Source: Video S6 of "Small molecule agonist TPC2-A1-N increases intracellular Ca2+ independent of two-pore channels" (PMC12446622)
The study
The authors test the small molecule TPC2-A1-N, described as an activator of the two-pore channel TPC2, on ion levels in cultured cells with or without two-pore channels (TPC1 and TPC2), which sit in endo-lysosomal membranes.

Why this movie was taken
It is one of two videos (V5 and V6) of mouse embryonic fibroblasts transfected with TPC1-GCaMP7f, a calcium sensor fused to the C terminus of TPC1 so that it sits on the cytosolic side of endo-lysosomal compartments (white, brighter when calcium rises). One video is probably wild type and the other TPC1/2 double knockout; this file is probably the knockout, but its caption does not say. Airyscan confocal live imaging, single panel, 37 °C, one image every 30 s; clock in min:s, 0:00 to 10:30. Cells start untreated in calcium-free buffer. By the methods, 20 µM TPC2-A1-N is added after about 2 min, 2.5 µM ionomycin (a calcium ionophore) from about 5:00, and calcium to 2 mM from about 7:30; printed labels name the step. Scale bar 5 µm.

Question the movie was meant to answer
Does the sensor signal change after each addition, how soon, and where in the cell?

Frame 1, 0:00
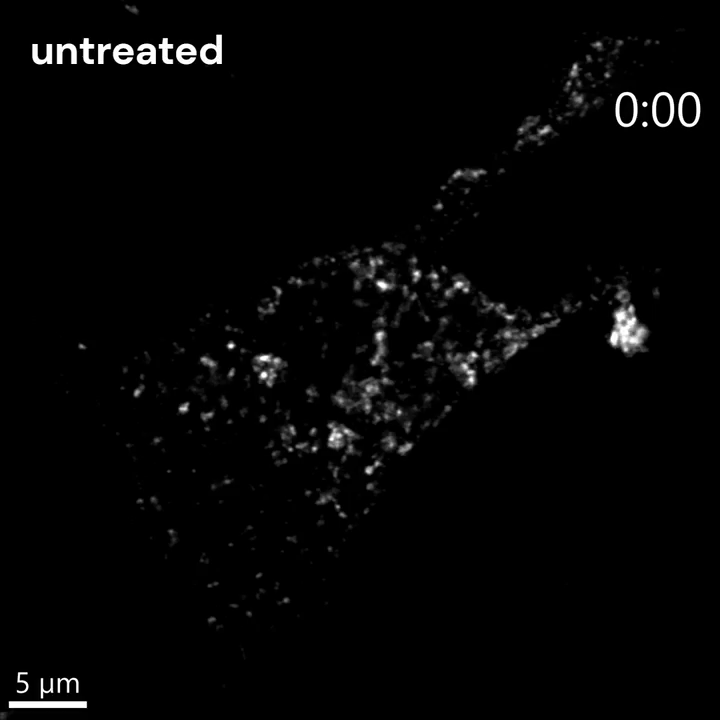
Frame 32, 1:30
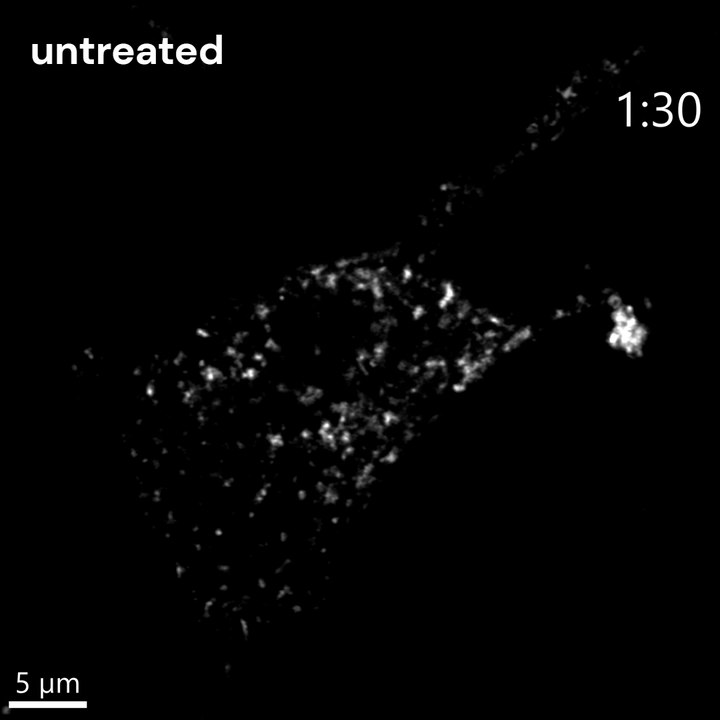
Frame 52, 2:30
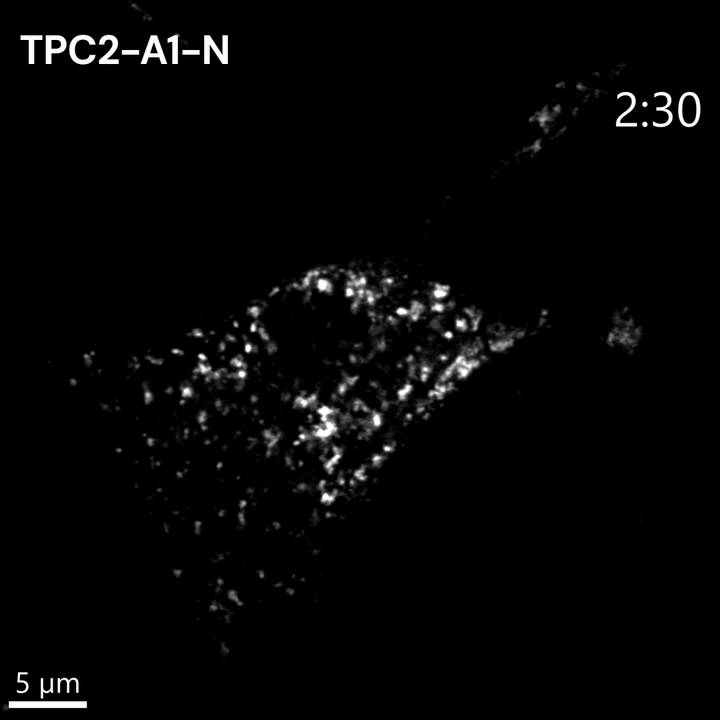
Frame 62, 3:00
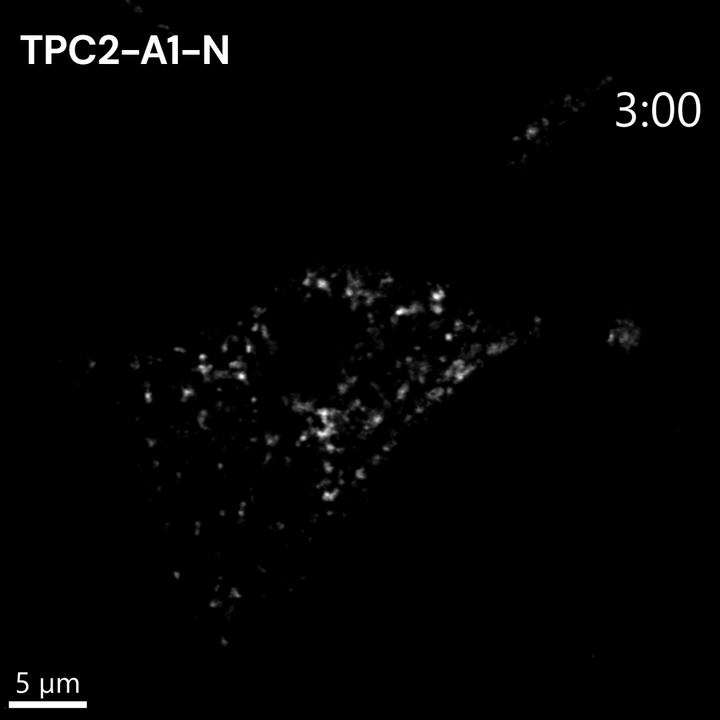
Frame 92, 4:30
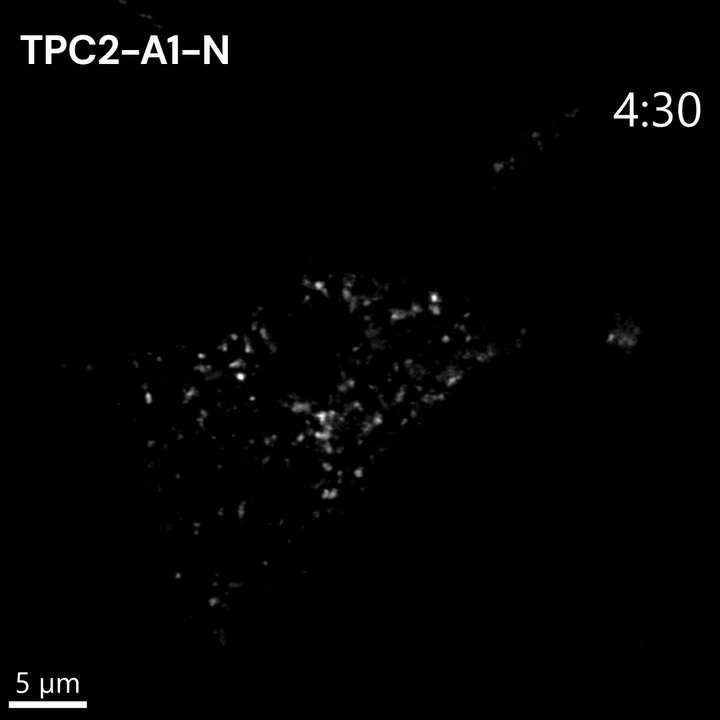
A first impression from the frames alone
A single-image brightening on compound addition in a cell that is probably TPC1/2-null. Frames: body vesicles brighten to about 1.7 times the untreated level at 2:30, then fall below it at 3:00. Earlier notes record a similar but larger brief rise in the companion cell. Established: without external calcium a true rise must come from stores. Inference: if this is the knockout, the rise either needs no endogenous TPC2, goes through the sensor's own TPC1, or is an addition effect (flow, focus). Because it lasts one image, its real peak and onset site are unknown and slower sampling would miss it. Dimming of the outlying cluster and process base at the same step leaves a focus contribution open.

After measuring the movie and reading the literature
Knockout cell's calcium flash is already published
One mouse cell lacking its own two-pore channels flashes brighter for a single image when the drug TPC2-A1-N is added; this is most likely calcium released from internal stores, and it is the result the source paper itself reports.

What could not be tested comes first: there is no reference colour, no vehicle addition with this sensor, no pore-dead TPC1, and only one knockout cell. The cause of the flash in this cell is therefore inferred.

The flash itself is real. The sensor sits on the outside of endo-lysosomes and brightens with cytosolic calcium. The cell body is steady for two minutes, reaches 1.57 times its untreated mean in the first image after TPC2-A1-N (1.67 times the image before), then falls to 0.61 and, by 5:00, to 0.40. Vesicles re-detected in each image agree: 95, 134, 66. The rise spreads over the body: left 1.90, perinuclear 1.63, short-process edge 1.41. The process base does not rise, and the outlying cluster drops to 0.17. The wild-type companion does the same, 2.90 then 0.81. That is one of one cell per genotype.

Focus was the chief worry. From 2:30 to 3:00 the same vesicles remain (correlation 0.84 against about 0.25 when displaced), and 90% are brighter at 2:30. So the fall is mostly sensor dimming. The step into 2:30 is less secure: vesicles were moving too much to verify the plane, and the image is slightly softer. DMSO in four ER-sensor movies changes brightness by 1.01 to 1.14 times, an imperfect vehicle comparison.

The legend settles genotype: V6 is TPC1/2 knockout. The reader left three routes open; the paper narrows them. Double-knockout fibroblasts loaded with Fura-2 respond in calcium-free buffer and with EGTA, so the sensor's TPC1 is not needed for such a rise. Thapsigargin nearly removes it, and the ER indicator empties equally in both genotypes. The best reading is ER-dominated calcium release without endogenous TPCs. A 2026 paper argues instead for a TPC2 route.

The source paper states this result, pooled over 51 knockout and 43 wild-type cells, citing these videos. Fig. S11's picture was refused twice. The one-image duration is not discussed in the text read; Fura-2 transients last minutes, but at room temperature.

A by-product is less ordinary. After the flash, vesicles nearly stop moving in both cells: two-minute pattern correlation goes from 0.11-0.12 to 0.64-0.68, and artificial dimming does not reproduce it. Slowing by this drug was reported in HeLa and read as TPC2 action. Two cells without vehicle control cannot decide. The finding as handed over is real, and already the paper's conclusion.

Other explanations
1. Focus or flow artefact as the whole rise: about 8%. For: cluster falls to 0.17, process base does not rise, image slightly softer at 2:30. Against: dimming at 3:00 occurs with vesicles retained; 1 of 1 V5 repeats it at the same step; DMSO in V1-V4 at most 1.14x (different sensor, fading baseline). The plane into 2:30 cannot be verified: correlation 0.41 there, 0.29-0.38 untreated. A focus shift may still explain the cluster and bias the amplitude (about 50%).
2. Sensor's own TPC1 as a necessary route: about 8%. Against: Fura-2 in double KO cells; no TPC1 current with the drug in eLife 2020, n = 3. Not tested in this cell.
3. Compound fluorescence: about 2%. For: the share of non-zero background pixels rises from 0.0000-0.0002 to 0.0013 at 2:30. Against: it stays at 0.0007-0.0014 at 3:00-3:30 while the cell has dimmed, and background mean is only 0.005 grey levels.
4. Display rescaling or repeated frames: about 1%. The cluster moves the opposite way.
5. Bleaching as the cause of the later fall below baseline: unlikely in V6 and V5, where untreated images lose at most a few percent and the drop is abrupt. Cause of the undershoot is untested.

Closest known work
PMC12446622 (source, opened): same movie and claim, pooled numbers; nothing about the brightening is left as new.
PMC9346130 (Nat Commun 2022, opened by passages): nearest outside paper. TPC2-GCaMP6s rises with TPC2-A1-N in HeLa without external calcium; the drug also slows lysosomes, read as native TPC2 action. Left as new: only the same slowing in a TPC1/2-KO cell, 1 cell.
PMC7108868 (eLife 2020, opened by passages): TPC2-GCaMP6s signal lost with pore-dead TPC2; no TPC1 current; also mentions an inhibitory effect on lysosomal motility. Opposite conclusion on the need for TPC2.
PMC13462750 (Nat Commun 2026, opened by passages): 20 uM drug empties ER in HEK-293; GCaMP6-TPC2 signal persists after ER depletion, which goes against a purely ER source near lysosomes. Cites the source paper.
PMC10931537 (Cell Rep): abstract opening only, not opened.

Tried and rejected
Focus as the sole cause: aligned vesicle correlation, per-vesicle ratios, sharpness, pattern width, and vesicles re-detected in each image; the softer V6 image at 2:30 is reported as against. Sweep within the scan: no clean row gradient in V6; V5 lower rows brighten more (about 3.0-3.6 against 2.2-2.8 over most rows), but anatomy and saturation confound it; no timing claim. Vehicle with the same sensor: not available. Early V5 and V1-V4 numbers included clock digits; repeated without them. Dimming as the cause of the apparent arrest: rejected. Fig. S11 image: refused twice.

